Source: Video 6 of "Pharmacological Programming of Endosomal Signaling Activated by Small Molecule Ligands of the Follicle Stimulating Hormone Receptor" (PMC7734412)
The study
The authors compare the natural hormone FSH with small-molecule FSHR ligands (B3, T1 and T2) in HEK 293 cells expressing human FSHR, looking at receptor internalization, return to the plasma membrane and cAMP signaling, and at the part played by the endosomal adaptor protein APPL1.

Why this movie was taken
It belongs to the set in which APPL1 was depleted with siRNA and cells were given FSH (10 nM), B3 or T1 (10 μM). By file order this is probably the FSH-treated cell, but the file has no caption and the ligand and siRNA condition are not certain. FSHR carries the pH-sensitive GFP variant SEP, dim in acidic vesicles and bright at neutral pH outside the cell. Single-panel grayscale live TIRF microscopy shows fluorescence at and near the basal membrane. Recording was 1 min at 10 frames per second, 37°C, starting after about 5–20 min of ligand; the printed clock runs 00:00:00 to 00:00:59. About half the 600 frames may be repeats. No scale is given.

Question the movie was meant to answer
Do exocytic events of the tagged receptor occur in this condition, and if so how often and where?

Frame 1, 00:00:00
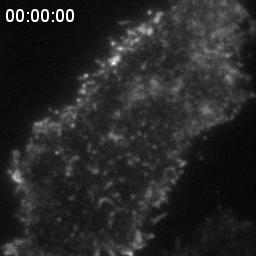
This HEK 293 cell carries human FSHR, a Gs-coupled receptor that raises cAMP when ligand binds it. Activated FSHR is internalized, and other work places much of it in small, very early endosomes, where APPL1 helps return it to the plasma membrane. The SEP tag should sit on the receptor's extracellular side, so it faces the lumen of a carrier and is dimmed there if the lumen is acidic. When a carrier fuses, the lumen opens to neutral medium and SEP should brighten abruptly, then fade as receptors diffuse away. The experiment asks whether such fusions still occur with APPL1 presumably depleted and ligand, probably FSH, already present for minutes.

At this moment the cell still holds plenty of receptor at its basal surface. FSHR is concentrated in bright clusters and short projections along the cell margins, where folded or closely adherent membrane may add to the signal. It spreads more evenly across the broad end of the cell, and elsewhere the basal membrane is dimmer, dotted with puncta and a few curved structures. These puncta could be receptor clusters, coated pits, membrane ruffles or incompletely acidified endosomes. One frame cannot identify a fusion, which is defined by its sudden onset and decay.

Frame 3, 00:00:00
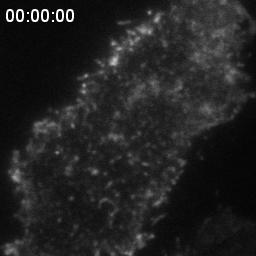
The cell shows no clear receptor delivery in this fraction of a second: no punctum flares suddenly and then spreads into the surrounding membrane. The FSHR-rich clusters and short projections along the margin keep their positions, as do many interior puncta and the curved structure in the narrower part of the cell. Their persistence favours receptor held in stable places, such as adherent or folded membrane, clustered patches or coated pits, over receptor just released by a fusing carrier. A docked, weakly acidified endosome could also stay this still, so the interior puncta remain unidentified.

Receptor signal falls by about 13% over the whole cell in 0.2 s, margin and interior alike, and a neighbouring cell at the edge of the field loses the same fraction. That points to bleaching as illumination begins, not internalization, which would remove receptor locally and, in other work, over minutes. So short an interval says little about how often exocytosis occurs with APPL1 presumably depleted.

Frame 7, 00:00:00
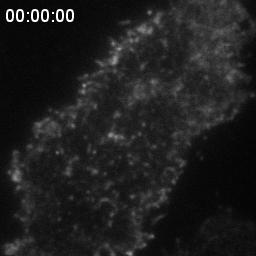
The cell is reshaping where receptor sits at its basal membrane, but it still shows no completed delivery. In the middle of the cell a small FSHR punctum brightens within a few tenths of a second and stays compact, without spreading outward. The same spot was already bright at the first moment and dim a few tenths of a second ago, so it is flickering rather than newly arriving. That suits a receptor cluster, coated pit or weakly acidified endosome moving slightly in the TIRF field better than full fusion. Close by, one end of an existing FSHR-rich streak brightens by the end of the interval. Its decay and spread have yet to be seen, and a shift of membrane or endosome toward the coverslip could look the same as a fusion.

The margin is less fixed than I suggested earlier: one patch loosens into a rounder outline and a bright cluster dims while neighbours persist. Membrane undulating through the TIRF field probably explains this better than endocytosis, given the speed.

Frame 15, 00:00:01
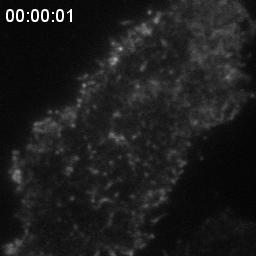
The cell now loses the small FSHR punctum in its middle that had just brightened. It holds until about 1 s, weakens over a few tenths of a second and is then gone, with no visible halo of receptor around it. It has now been bright, dim, bright and dim again within little more than a second. Such flicker in place fits a weakly acidified endosome or receptor cluster bobbing in the TIRF field better than a carrier that fused once and released its receptors, so it is a poor candidate for delivery.

The nearby streak's brightened end also dims while the streak itself persists, so that rise was temporary and again showed no clear spread.

Broader FSHR-rich patches in the upper interior and along the margin change outline or fade within the second. Membrane flexing against the coverslip probably explains this, since such extended areas seem too large for single carriers.

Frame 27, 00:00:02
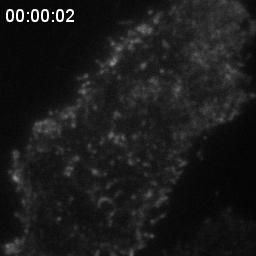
The cell concentrates receptor signal at one spot in the upper interior but still shows no clear fusion. Beside the broad hazy patch there, a soft FSHR focus strengthens within about 0.3 s from signal that was already flickering in that place. It then alternately sharpens and blurs and is still present at the end. A single full fusion should start from a dark site, peak once and decay as receptor diffuses away, so this fits better with membrane flexing toward the coverslip, or a weakly acidified endosome bobbing in the TIRF field. Repeated small deliveries at one site are possible but not resolved.

Lower in the cell, the curved structure opens into a clearer arc. Because it changes shape yet persists, it is probably a membrane fold or tubular endosome rather than a coated pit, which is compact. A small punctum also stands out near the lower left by the end. It has brightened and dimmed there since the first second, which argues against a fresh delivery.

Along the upper margin, one bright point merges into its neighbours while the larger clusters remain, consistent with continued edge movement.

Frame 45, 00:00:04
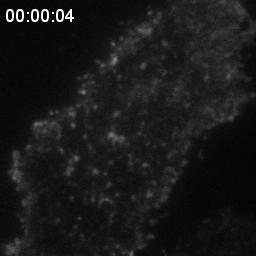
The cell opens what may be a receptor carrier at its surface. In the interior of the narrower part, at a spot with no receptor signal before, an FSHR punctum reaches full brightness within about 0.3 s, soon after 3 s. It is still compact at 4.4 s, only slowly dimming. So abrupt an onset from a dark site suits a pore admitting neutral medium to a carrier whose receptors have not yet dispersed. No halo has appeared, so a weakly acidified endosome dropping into the TIRF field remains possible.

The focus in the upper interior fades, tightens briefly into a compact point near 3.8 s, then is almost gone. The surrounding hazy patch fades unevenly over the same period, so basal membrane lifting slightly from the coverslip explains both better than fusion. The small punctum near the lower left dims to a faint spot without visible spread.

The arc, the mid-cell streak and several interior puncta persist, as expected of lasting FSHR-rich structures rather than fresh deliveries. Along the lower right margin, finger-like projections become less distinct, consistent with continued edge movement.

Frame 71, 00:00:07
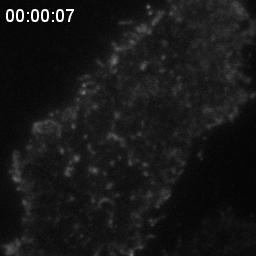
The cell probably delivers receptor into its surface membrane. The punctum that appeared in the narrower part soon after 3 s dims, flares again at 5.0 s, then loses its core within about 0.4 s. As the core fades, FSHR signal in the membrane around it rises to about twice its earlier level, and all of it is gone by about 5.8 s. That sequence suits a carrier that opened first and let its receptors diffuse away about two seconds later. SEP-tagged receptors in cultured neurons can be held at the fusion site in a similar way [PMC4217495]. A second carrier fusing at the same spot, or a compartment blurring as it leaves focus, is less likely but possible. Near the lower margin another punctum flashes for about half a second at 4.7 s without a halo, so it is only a weak candidate.

In the upper interior, a small receptor punctum sharpens from faint earlier signal and stays compact, as a coated pit, cluster or tethered endosome would. The hazy patch beside it keeps thinning unevenly, from membrane lifting off the coverslip, bleaching or both. The mid-cell streak narrows to a thin, bent line while holding its place, so it is probably a fold or tubule. Along the upper margin, a slender receptor-bearing projection becomes distinct.

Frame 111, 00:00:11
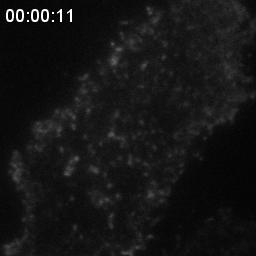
The cell keeps rearranging receptor already at its basal surface, and no site flares and spreads in this interval. The clearest change is in the arc in the narrower part of the cell. It stays a smooth curve until about 9.3 s, then shortens and kinks by about 10 s as a hazy receptor-bearing patch thickens against one end. By 11 s it is a short, uneven bent line beside that haze. A membrane fold shifting against the glass, or a tubular endosome bending, would fit. Receptor spreading from a fusion would also leave haze, but no flash precedes it.

In the upper interior, the compact puncta hold their places while the haze below them thins almost to background. The one that sharpened after 4 s brightens further near 9 s and has been at its site, though often faint, since the start. That favours a coated pit, cluster or tethered endosome over a carrier that has emptied. Bleaching adds to the haze's loss.

Along the upper margin, a large FSHR cluster dims, then sharpens again near 9 s without spreading, and the rounded patch becomes granular, consistent with continued membrane flexing.

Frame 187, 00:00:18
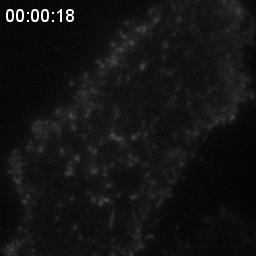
The cell holds much of its receptor in lasting basal structures and makes no clear full fusion. One brief candidate appears inside the margin of the narrower part. At 16.1 s an FSHR punctum flashes for about 0.2 s from a dark site, with a faint rise around it as it vanishes. A very small carrier fusing could do this, but the surrounding rise is too weak to be sure. The mid-cell streak persists, joined by a faint strand to the punctum above. That strand has been visible on and off since the first seconds and strengthens again by about 16 s, so the whole forms a lasting bent, branching line. A receptor-bearing tubule or membrane fold would look like this, whereas a carrier that had emptied would not. Beside it, a punctum becomes distinct by 16 s and is still compact at 18 s, which suits a coated pit, cluster or tethered endosome better than release.

Towards the narrower part of the cell, a beaded rod separates into two main puncta by about 14 s. An endosome dividing or a fold losing contact in its middle could explain this.

Along the upper margin, several small FSHR points sharpen together near 17 s and dim by 18 s. Their shared timing favours membrane moving in the TIRF field over separate deliveries.

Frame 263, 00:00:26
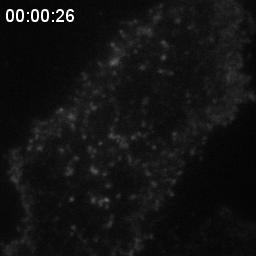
The cell remodels lasting FSHR-bearing structures without a clear full fusion. Many puncta across the cell sharpen together within about 0.3 s at 22.6 s, and a neighbouring cell brightens in the same instant. A refocusing of the microscope is therefore far likelier than simultaneous deliveries, and details that sharpen from here on may have been present but blurred. In the upper interior, two puncta and a short paired structure stand out after this and stay compact, suiting coated pits, clusters or tethered endosomes; signal was already there before.

The mid-cell streak holds its place, hooks downward near 23 s, and becomes a beaded line with a small haze beneath it by 26 s, while the strand above it persists. A tubular endosome beading or a membrane fold partly peeling from the coverslip would fit. Just below the streak, a small punctum flashes for about 0.4 s near 25.6 s and fades without a halo, so it is at best a weak candidate delivery.

The broad end's interior darkens and leaves its rim the brighter part, probably reflecting altered contact with the glass. One upper-margin cluster is bright at 26 s, too late to judge.

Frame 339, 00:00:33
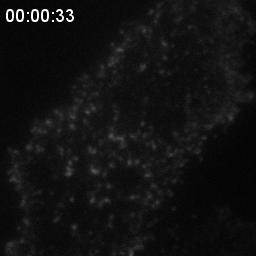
The cell again keeps receptor in lasting structures and makes no clear full fusion. One upper-interior punctum is faint around 27–28 s, regains strong FSHR signal over about a second by 29–30 s, stays compact until about 33 s and then dims. It sits where a bright punctum has been since the first frame, so this is the recovery of a lasting structure rather than a new carrier opening. A tethered, weakly acidified endosome or receptor cluster moving slightly in the TIRF field explains it best. Low in the narrower part, a small punctum flashes for about a tenth of a second near 29.8 s with no halo, too briefly to identify.

The mid-cell streak is compact again by 30 s and its strand stays visible, strongest between 27 and 31 s. The breakup I described at 26 s was therefore temporary, favouring a flexing fold or tubule. Just below, a pair of puncta becomes distinct from about 30 s and remains compact, probably clusters, pits or tethered endosomes.

The bright upper-margin cluster dims into smaller points, and the broad rim weakens, consistent with changing contact with the glass plus bleaching.

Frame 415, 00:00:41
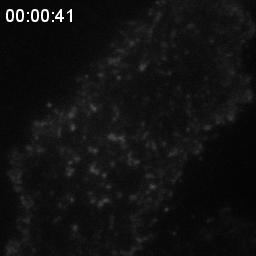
The cell keeps much of its visible FSHR in lasting basal structures, and no site flares and spreads in this interval. The mid-cell streak persists, with the strand above it as a curved line. The pair of puncta below the streak blurs at about 36 s, becomes a branched cluster at 37 s, fades, then reappears as a hook by 41 s. Separate coated pits would not readily join like this, so I now favour a flexing membrane fold or tubular endosome over the clusters or pits I suggested for that pair.

One upper-interior punctum stays compact throughout, as a tethered endosome or stable receptor cluster would. Near the lower right margin another sharpens by 41 s, but weaker signal was already there, arguing against fresh delivery. Outside the upper margin, a thin receptor-bearing strand reaches out near 39 s, and a point at its end brightens by about 40.4 s and is still there at 41 s. It is probably the tip of a projection. The upper margin otherwise softens, probably from changing contact with the glass plus bleaching.

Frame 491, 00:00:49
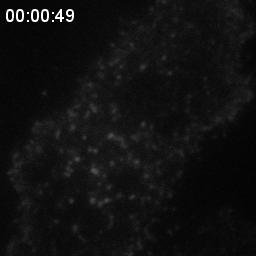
The cell now makes its clearest delivery of receptor to the surface. In the narrower part, inside the receptor-rich margin, an FSHR punctum appears from a dark site at 47.5 s and peaks within about 0.2 s. Its core loses nearly half its brightness in the next 0.1 s and most of it within a second. As the core falls, signal in the membrane around it rises slightly later and lingers, forming a faint, widening ring by about 48.3 s. Centre first, surroundings after, is what a carrier opening to neutral medium and losing receptor by lateral diffusion should produce. An endosome only entering and leaving the TIRF field should not leave a spreading ring. The site is not far from the brief flash at 16 s. Its lifetime, between one and two seconds, is close to the 1.46 s average of luteinizing hormone receptor recycling events in similar cells [PMC5732320].

At 46.1 s the site that seemed to release receptor near 5 s flashes again for about 0.3 s, without clear spread. A second carrier using the same place, or one compartment briefly reopening, could explain this.

Elsewhere the cell mostly reshapes lasting structures. The mid-cell streak thins into a bent line, and the hook below it becomes a rod beside a punctum, then mainly one punctum, again suggesting a flexing fold or tubule. The point outside the upper margin almost vanishes, then reappears further out, consistent with the tip of a swinging projection or a detached vesicle.

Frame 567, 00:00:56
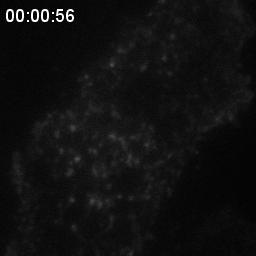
The cell again rearranges receptor without a new delivery: no dark site flares and spreads in this interval. Low in the middle, a bright FSHR punctum holds its place until about 54 s, dims by 55 s and leaves a diffuse patch by 56 s. Receptor dispersing from a cluster or carrier could do this, but no flash precedes it. The patch also appears after the dimming, so membrane lifting and shifting near the glass is likelier. Across the middle of the cell the diffuse signal creeps up while the broad end keeps fading. Fine detail softens meanwhile, so a change of focus or deeper receptor-bearing compartments coming into view explain this better than added surface receptor.

Outside the upper margin, the receptor-bearing point moves back toward the cell from 49 to about 54 s and is then lost. This favours the tip of a retracting or swinging projection over the detached vesicle I had left open. The margin's clusters beside it blur into haze from about 51 s, consistent with edge movement plus bleaching.

The mid-cell streak fades near 55 s and returns as a bent line reaching toward lower puncta, as a flexing fold or tubule would. An upper-margin punctum is bright at 56 s, but it was already visible near 54 s, arguing against fresh delivery.

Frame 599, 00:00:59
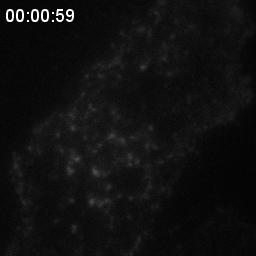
The cell ends the minute with no further delivery, still rearranging lasting FSHR-rich structures. Low in the middle, the diffuse patch present at 56 s tightens into a compact spot by 57 s, softens, then sharpens again by 59 s. Receptor freed by fusion should keep spreading, so this return weakens dispersal and suits flexing membrane or a tethered endosome. The mid-cell streak loses its lower reach by 58 s, leaving two joined beads, again like a fold or tubule.

The upper-margin punctum, bright at 56 s, fades into a faint, fairly even edge without a halo. A punctum in the upper interior brightens in place from earlier signal, so it is not clearly new. A thin line near the lower edge appears too late to judge.

Across the minute, the cell made one clear delivery, at 47.5 s, and one probable one that opened soon after 3 s and released near 5 s, with a few briefer flashes that cannot be assigned. Exocytosis therefore persists here but is infrequent. Without a control cell, this cannot be attributed to APPL1 loss.

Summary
FSHR cycles between plasma membrane and endosomes. Its SEP tag dims inside acidic carriers and should flash when fusion opens them to neutral medium. This HEK 293 cell mostly rearranged receptor already near its base, with rare deliveries on top. At 0 s FSHR filled marginal clusters, the broad end and scattered interior puncta. A punctum in the narrower part opened from a dark site soon after 3 s, flared again at 5.0 s and spread into the surrounding membrane. At 47.5 s a second, nearer the margin, flashed and spread more clearly. Between them an arc kinked and shortened near 10 s, and the mid-cell streak with its strand bent, beaded and recovered, probably as a membrane fold or tubular endosome. A cell-wide sharpening at 22.6 s was shared by a neighbouring cell, so it was refocusing. Overall signal fell to about a quarter, down to about 10% in the broad end but only to about 64% in the punctate middle. The neighbour faded too, so bleaching dominates; altered contact with the glass and internalization may contribute but cannot be separated.

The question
Yes, exocytic events of the tagged receptor occur in this cell, but seldom: one clear and one probable delivery in a minute, after examining every frame. The clear one, inside the margin of the narrower part, rose within about 0.2 s, and its core faded as a ring of receptor widened around it. The probable one, in the interior of the narrower part, held its receptors for nearly two seconds before they spread. Briefer flashes without clear spread, at 4.7, 16.1, 25.6, 29.8 and 46.1 s, could be small fusions or endosomes crossing the TIRF field. Both deliveries lay in the narrower part, but two events cannot establish a preferred site. In other work APPL1 depletion strongly inhibited recycling events of the related luteinizing hormone receptor and prevented FSHR recycling [PMC5732320], and a low rate here would agree. Another movie of this study, also unlabelled, shows at least eight spreading flashes by the same test, and a third about two. Those cells differ in brightness and perhaps in ligand, so with neither ligand nor siRNA confirmed, this movie cannot show what APPL1 depletion did.

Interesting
First, several compact structures, including an upper-interior punctum and the mid-cell streak, occupy the same sites at 0 and 59 s while diffuse signal fades. The upper-interior punctum dimmed near 27 s and recovered by 30 s in place. They may be clathrin plaques, adhesion-linked clusters or tethered endosomes. Persistence is fairly certain; identity is not. Labelled clathrin, paxillin or EEA1, brief acid quenching and FRAP would separate these.

Second, the early delivery seemed to open before it released, and the same otherwise dark site flashed again at 46.1 s. Held and repeated fusions at one site are known for SEP-tagged receptors in mature neurons [PMC4217495], so a similar mode in HEK cells would be notable. My confidence is moderate for the release and low for reuse of the site. A pH-insensitive second tag and rapid pH switches would show whether one compartment reopened.

Third, the arc's kinking beside a growing haze could be a tubular endosome bending or a fold losing contact with the glass. My confidence in either is low. A membrane dye, a retromer or sorting nexin marker, and deeper imaging would help.

